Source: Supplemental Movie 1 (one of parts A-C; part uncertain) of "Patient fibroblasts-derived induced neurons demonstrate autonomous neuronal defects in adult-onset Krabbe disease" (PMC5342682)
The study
The authors convert skin fibroblasts from healthy people and from two patients with mutations in the lysosomal enzyme gene GALC directly into induced neurons (iNeurons), by knocking down PTBP1 with a lentiviral shRNA. They use these cells to study the disease in human neurons without myelinating glia.

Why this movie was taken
To view mitochondria and lysosomes together in living iNeurons, for comparison between control and patient cells. Mitochondria are labelled by transfected Mito-GFP (green), lysosomes by Lysotracker-Red (red). Single panel, DeltaVision fluorescence microscope, one frame every 3 s for 3 min (61 frames); the clock is printed at lower left. Scale bar 15 µm. No psychosine treatment is stated for this movie.

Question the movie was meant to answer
What do the mitochondria look like in these iNeurons, how are they and the lysosomes distributed, and how do they behave over 3 min?

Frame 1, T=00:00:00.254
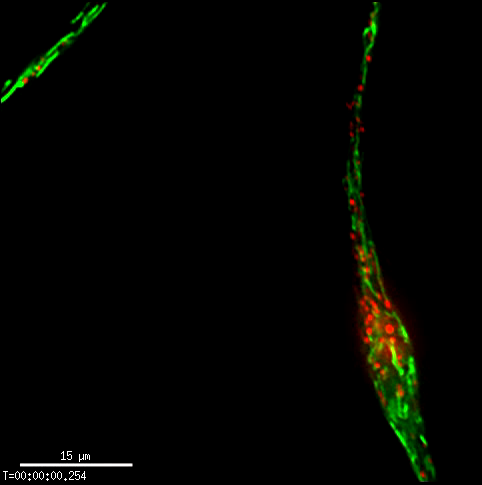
This induced neuron, converted from a skin fibroblast by PTBP1 knockdown, keeps two organelle systems in one elongated cell: mitochondria, which make ATP and buffer calcium, and lysosomes, which digest lipids and worn-out organelles. In neurons generally, kinesin and dynein carry both along microtubules, while mitochondrial fusion and fission set mitochondrial length. GALC normally breaks down galactosylceramide and psychosine inside lysosomes. The comparison asks whether its mutation disturbs either organelle in neurons without myelinating glia; this donor is unknown.

At the start, Mito-GFP shows mitochondria as threads and rods lying along the long axis of the processes, probably following microtubule bundles. They are several micrometres long both in the neighbouring cell's process and in the far part of the main process, with shorter, fainter pieces in the thin stretch between, so the population is not wholly fragmented. LysoTracker, which collects in acidic compartments, marks lysosomes crowded at one end of the cell body, probably near the nucleus and microtubule-organising centre, and scattered singly along the process. Most are small, but one is about 1.3 µm across. Their labelling shows that they hold acid, not that GALC works. Mixed signal in the thick soma may be organelles stacked in depth, so it does not establish contact or mitophagy. Motility cannot yet be judged.

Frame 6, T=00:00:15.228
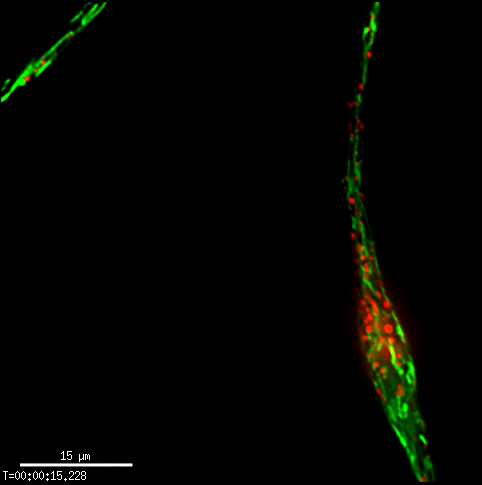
Over these 15 s, the iNeuron holds most of its organelles in place, while the neighbouring cell shifts its lysosomes along its process. In the neighbour, the clearly visible lysosomes all move the same way, by about 0.4-1 µm, unequally, while the ends of several mitochondria beside them barely shift. The shared direction suggests a sliding cytoskeletal track or the same net motor pull; the unequal distances argue against simple drift of the cell.

In the iNeuron, the large lysosome in the soma and most lysosomes along the process stay within a few tenths of a micrometre of their starting positions. One far out in the process shifts about 0.5 µm away from the soma. Motor-driven lysosomes in other neurons travel at roughly 1-2 µm/s [PMC9718525], so this one is creeping or being jostled. Most are probably tethered, paused or confined by the crowded cytoplasm; 15 s is too short to call transport defective.

The mitochondria keep their elongated layout, but they are not rigid. At the edge of the soma, a rod-like mitochondrial cluster opens into a loop-like outline, probably by bending or by neighbours shifting; a change in depth could look similar, so this is not evidence of fusion or fission. LysoTracker remains punctate, so the compartments stay acidic.

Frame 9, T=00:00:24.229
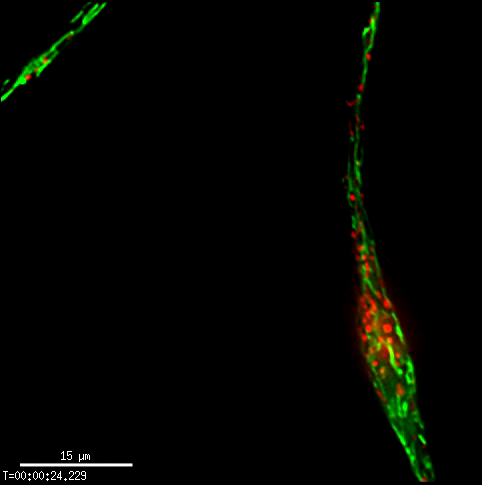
The iNeuron keeps its organelles nearly in place for another 9 s, with only slow, local movement along the process. A lysosome far out creeps about 0.3 µm toward the soma, while one nearer the soma creeps a similar distance outward. Their opposite directions argue against drift of the whole cell. Both move at only about 0.04 µm/s, far slower than sustained kinesin or dynein runs in other neurons, so they are probably tethered or held by opposing motors, or being carried by small movements of the cytoskeleton. The soma's lysosomes, including the large one, move little and largely together.

The mitochondria remain long and aligned with the process. The loop-like outline at the soma's edge persists, so it was not a momentary flicker, though it still does not distinguish one curved mitochondrion from several touching. I see no clear fission, fusion or delivery of a lysosome to a mitochondrion.

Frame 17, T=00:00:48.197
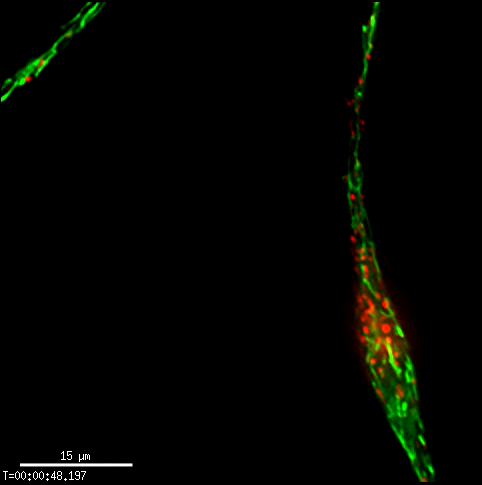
The neighbouring cell now shows the liveliest movement. A lysosome beside its mitochondrial bundle advances about 1 µm along the process by 0:33, then reverses and covers about 1.5 µm by 0:42, at roughly 0.1-0.2 µm/s. A quick reversal of one cargo fits kinesin and dynein taking turns. Also in that process, a mitochondrial thread beside the main bundle sends its leading tip about 1.7 µm farther, starting near 0:30, while its rear end stays put. The thread is therefore stretching or unfolding along its track, probably pulled from the front, rather than moving as a whole.

In the iNeuron, lysosomes creep in both directions while most organelles hold their places. One far-out lysosome gradually advances about 0.8 µm away from the soma, closing on another that hardly moves, while one near the base of the process ends about 0.6 µm closer to the soma. These unequal shifts cannot be whole-cell drift and again suggest short motor steps against tethers or opposing motors. The soma's lysosomes, including the large one, mostly shift together by a few tenths of a micrometre.

The loop at the soma's edge has become less distinct, which fits reversible bending or a depth change. In the far process, a side piece looks more separate from its thread, but a focus change could explain this, so fission is unproven.

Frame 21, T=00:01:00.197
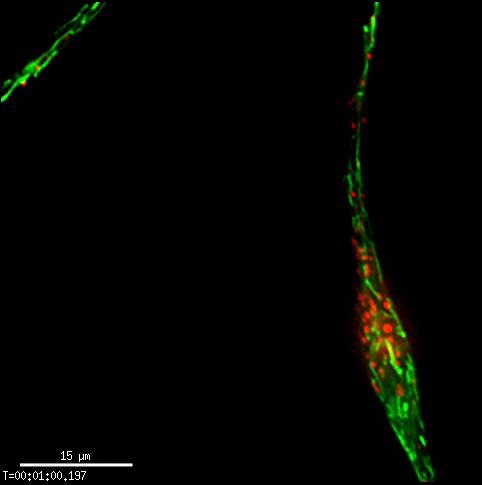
Some organelles now make brief, faster moves, which suggests motors are engaging them. In the neighbouring cell, a lysosome beside the mitochondrial bundle moves about 1.2 µm along the process in the first 6 s, at about 0.2 µm/s, then slips back about 0.4 µm while the adjacent bundle stays put. The mitochondrial thread beside that bundle advances another 1 µm or so in the same direction, and its rear end now starts to follow, so stretching is giving way to transport of the whole organelle. In the iNeuron's far process, a lysosome appears to jump outward about 0.75 µm in 3 s, although one spot fading as its neighbour brightens could mimic this. Runs that end or partly rebound fit short motor pulls against tethers or opposing motors. Most other lysosomes, including the large one, shift less than 0.5 µm.

In the soma, a hooked row of lysosomes resolves into separate spots, probably neighbours spreading or changing depth rather than one tubule dividing. A stubby mitochondrion at the soma's edge becomes a thin thread ending in a bright tip, which suggests sliding or reorientation; its join to the thread behind is too unclear to call fusion. The mitochondria otherwise remain elongated.

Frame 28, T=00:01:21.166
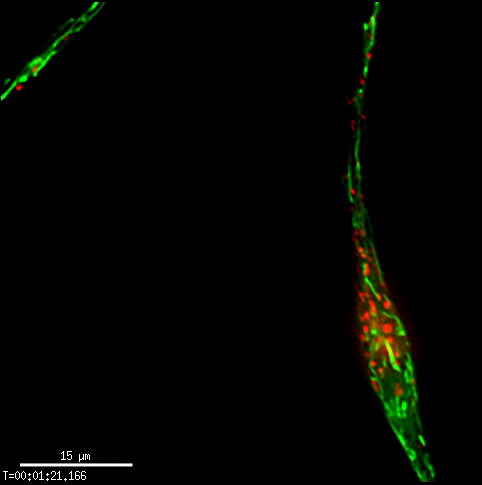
The neighbouring cell now transports a whole mitochondrion. The thread that had stretched beside its bundle moves steadily along the process, its rear end travelling about 2.7 µm in these 21 s (about 0.13 µm/s) while its front keeps pace. Mitochondria in other neurons average about 0.6 µm/s when they run [PMC2515853], so this one is slow but persistent, which fits motor pull against drag. Neighbouring mitochondria stay put, so the process itself is not carrying it.

In the same process, a lysosome covers about 0.9 µm in the thread's direction, mainly in the second half of the interval, and a second shifts about half as far. In the iNeuron's process, two lysosomes advance roughly 0.4-0.5 µm away from the soma while one farther out barely moves, which argues against simple drift. The large somatic lysosome remains in place.

The mitochondrion with the bright tip at the soma's edge thickens into a hooked end by about 1:12 and stays that way, so it is probably bending or folding. In the iNeuron's far process, a mitochondrial thread now looks interrupted next to a lysosome. Thinning, a depth change or fission could explain this, and the lysosome's position alone does not show contact. The network otherwise stays elongated.

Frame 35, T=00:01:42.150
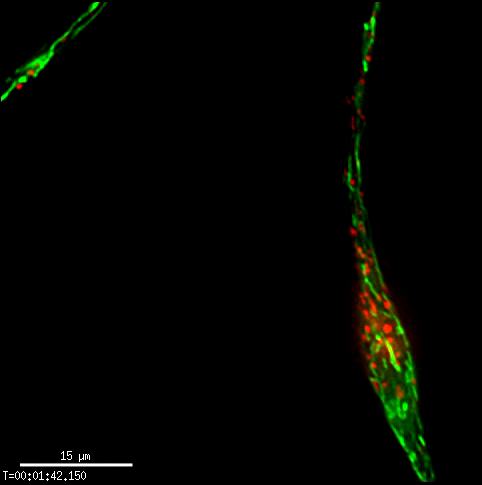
A travelling mitochondrion reaches the dense bundle in the neighbouring cell. The thread moving along that process speeds up, its rear end covering about 4.7 µm in 21 s (about 0.2 µm/s), and its front slides over the bundle from about 1:33. The bundle therefore looks broader and denser because a mitochondrion has arrived alongside it, not because the resident ones have gathered. Its length stays roughly 5-6 µm, so it moves without visible fission.

The iNeuron carries one lysosome steadily outward. Near the start of the thin process, it moves about 1.2 µm away from the soma without an obvious pause, while a neighbour beside it shifts only 0.3-0.4 µm. The soma-side end of the adjacent mitochondrion retreats in the same direction, so the two may be towed together or share a sliding track; this does not prove contact. Farther out, a lysosome moves about 1.1 µm toward the soma by 1:33, then turns and regains about 0.7 µm, which fits opposing motors. In the soma, a small lysosome at rest until 1:30 runs about 1.9 µm away from the process by 1:42, at up to 0.25 µm/s. The large lysosome stays put.

Far out in the main process, a short mitochondrial segment becomes faint and diffuse, more consistent with leaving focus than with fission.

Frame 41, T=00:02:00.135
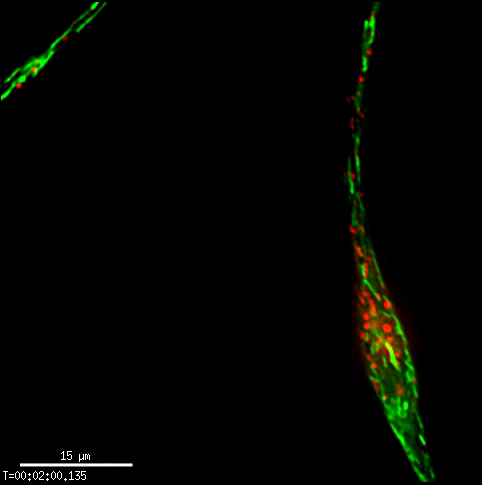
The iNeuron keeps moving individual lysosomes in both directions. Beside the paired mitochondrial threads in the thin process, one advances almost 0.9 µm away from the soma, and one much farther out advances about 0.8 µm, while a lysosome between them shifts only about 0.3 µm. That mismatch argues against simple drift. In the soma, the small lysosome that ran away from the process in the last interval creeps, then covers the larger part of its roughly 1.7 µm further shift late in the interval, probably a brief motor run after a tethered phase. Two lysosomes along the soma's margin draw closer without merging, and the large one stays put.

In the neighbouring cell, the travelling mitochondrion slides on through the bundle. Its front comes out on the far side by about 1:48 and reaches a short mitochondrion resting there, while its rear end advances about 2 µm and then seems to stop near 1:51. The broad patch opens into distinct threads again as it passes. The slowdown fits docking, crowding or a tug between motors; touching the resident piece is not evidence of fusion. Another thread along the process also becomes clearer, through sliding or coming into focus. Mitochondria remain elongated, with no clear fission, fusion or mitophagy.

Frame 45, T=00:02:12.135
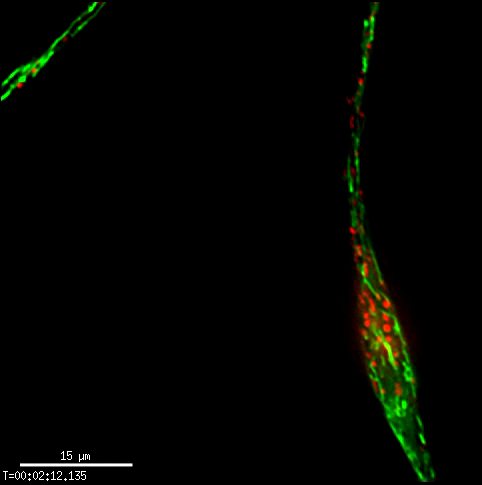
The iNeuron moves a few lysosomes independently while its mitochondrial network remains elongated. Near the soma's tapered end, away from the process, a small lysosome holds nearly still for 6 s, then moves about 0.9 µm toward the process. It is probably the one that ran the other way in the last interval; if so, the reversal suggests that opposing motors share one cargo. Far along the process, one lysosome advances about 0.8 µm outward while a neighbour shifts about 0.3 µm back, so drift cannot explain both.

A second lysosome becomes distinct about 1.4 µm from the large one, on its process side, between 2:06 and 2:09, and persists. It probably rose into focus or moved in; budding from the large lysosome is possible, but no connecting neck is visible.

At the soma's margin, a wavy mitochondrial stretch takes on a small loop by about 2:06, probably through bending or overlap. I see no convincing fission or fusion.

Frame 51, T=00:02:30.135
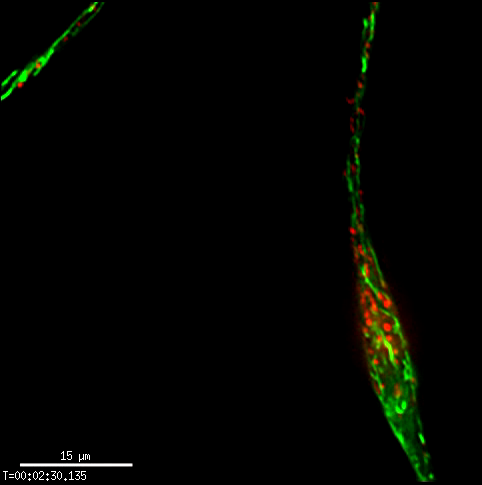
The iNeuron moves one somatic lysosome toward the process while the large one stays put. The small lysosome that had appeared beside the large one is displaced toward the process at 2:15 and gone from its old place by 2:18, as signal strengthens beside another lysosome about 2-3 µm away. A short motor run explains this sequence best, though a depth change could contribute; this makes it more likely a passing lysosome than a bud, and I cannot tell whether it fused or only docked there.

In the neighbouring cell, the rear end of the travelling mitochondrion draws out of the bundle by about 2:18, leaving a clear gap, and then rests. Because a thread of similar length had moved into the bundle from the other side, exit of that mitochondrion explains the gap better than fission, though a cut hidden within the bundle cannot be excluded. A lysosome there shifts about 0.8 µm along the bundle while another beside it stays still, and a further lysosome entering from the far end of the visible process creeps about 1 µm inward.

Near the soma's tapered end, mitochondria form a clear hook, while the marginal loop becomes less distinct, consistent with local bending. The population remains mostly elongated.

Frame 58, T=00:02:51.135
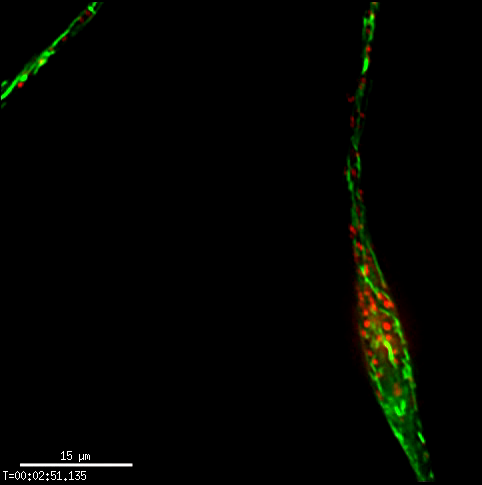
The neighbouring cell runs organelles in both directions at once along the same process. The mitochondrion that had passed through the bundle starts again: its rear part slides almost 2 µm along the process and partly out of view, slowly at first and faster after 2:42, while the thick thread next to it stays put. A faint lysosome in the bundle heads the other way, covering about 2.3 µm with one brief reversal. The brighter lysosome there creeps about 0.9 µm in the mitochondrion's direction by 2:42, then reverses and covers roughly 1.5 µm by 2:51. One farther along hardly moves, and the one that entered from the far end creeps another 1 µm inward. Such traffic suggests tracks used by opposing motors, with individual cargoes switching between them. The bright lysosome ends overlapping mitochondrial signal, which alone does not establish contact or mitophagy.

In the iNeuron, most lysosomes, including the large one, shift little, but the small one near the soma's tapered end sets off again after 2:39 and moves about 1.5 µm toward the process by 2:51. The hooked mitochondria there persist with a changed bend, and the network remains mostly elongated.

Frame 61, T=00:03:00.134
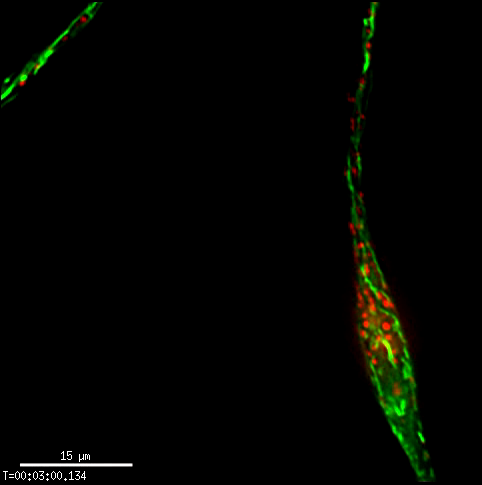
The iNeuron ends the movie with its fastest lysosome run. The small lysosome already moving along the soma's margin goes about 0.9 µm toward the process in 3 s, draws up beside a stationary lysosome by 2:57, and is gone from there by 3:00, when a spot appears almost 2 µm farther on. If this is the same lysosome, it covered about 3.7 µm at roughly 0.4 µm/s, accelerating: motor-driven transport, with a brief pass rather than fusion. A depth change could mimic the last step. A fainter lysosome farther back shifts about 0.8 µm the other way, while the large one stays put.

In the neighbouring cell, the lysosome overlapping mitochondria moves about 0.8 µm along the bundle and separates from the brightest overlap, which argues against engulfment there. Farther along, two faint lysosomes draw together into one brighter spot; overlap and fusion look alike here. A short mitochondrion reappears where one had rested since the start, probably uncovered as the travelling one left, though that one may have slipped back.

Over 3 min, mitochondria stayed mostly elongated and lysosomes mostly confined, with occasional runs by both. Without the donor's identity, neither pattern can be assigned to health or disease.

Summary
The induced neuron keeps mitochondria and lysosomes along a shared long axis, probably on microtubule bundles. At 0:00, Mito-GFP marks threads and rods in the processes and soma, while LysoTracker marks acidic lysosomes crowded in the soma and scattered singly outward. Most lysosomes stay confined or creep at about 0.02-0.05 µm/s, probably because tethers, crowding or opposing motors restrain them. Others travel: one near the base of the process moves more than 4 µm outward over the movie, mostly at a slow, steady pace; a small somatic one runs away from the process (1:30-2:00), returns, and covers about 5 µm toward it by 3:00, reaching roughly 0.4 µm/s if identity holds; and one in the neighbouring cell reverses repeatedly (0:24-0:42, 2:30-2:51). The clearest mitochondrial event is also in the neighbour. A thread stretches from 0:30, moves as a whole from about 0:51, covers about 9 µm by 1:48 at roughly 0.2 µm/s, and then probably slows, passes through the resident bundle and leaves view by 2:51. Elsewhere mitochondria bend and slide without general fragmentation. Fission, fusion and mitophagy remain unproven.

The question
The movie answers the descriptive question partly. Mitochondria are mostly elongated and aligned with the processes, with shorter pieces and local hooks or loops (0:00, 0:48, 2:12, 3:00). Lysosomes are mainly small and concentrated in the soma, with others dispersed along the process. Most of both stay broadly in place over 3 min, while a minority of lysosomes and at least one mitochondrion travel. A single plane limits claims about fission, contact and total organelle load. The disease comparison is not answered: the donor is unlabelled and only one iNeuron and part of a neighbouring cell are visible. The movie legend describes elongated strings in the control and fragmented or accumulated mitochondria in patients. If the separate files follow the legend's order this cell would be KD1, but nothing in the frames confirms that, and rough mitochondrial lengths in its process overlap those of the cell in the preceding set of files.

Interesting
1. In the far process, mitochondria and several lysosomes end about 1-2 µm farther from the soma (0:00 versus 3:00), while mitochondria at its base stay put and the cell body shifts only about 0.4-0.5 µm. Slow sliding or stretching of the distal process could carry them together. One basal lysosome moves over 4 µm outward while one beside it ends where it began, so motors must act too. Confidence is moderate. Photoactivated tubulin marks tracked beside lysosomes would test this.

2. The soma stays polarised: lysosomes crowd its process-facing part, while its opposite, tapered end is richer in mitochondria and holds few lysosomes. The microtubule-organising centre may set this pattern. The pattern is clear in this plane, but the cause is a guess. Staining nucleus, centrosome and Golgi, with z-stacks, would test it.

3. The roughly 1.3 µm lysosome moves only with the cell body around it, while smaller ones nearby run. Tethering or stored material might restrain it. Size alone is a weaker explanation, since sucrose-swollen lysosomes in another cell type keep normal active transport [PMC3908945]. It is one organelle. Tracking LAMP1-labelled lysosomes by size, with lipid and GALC-activity probes in identified control and patient cells, would test whether storage matters.

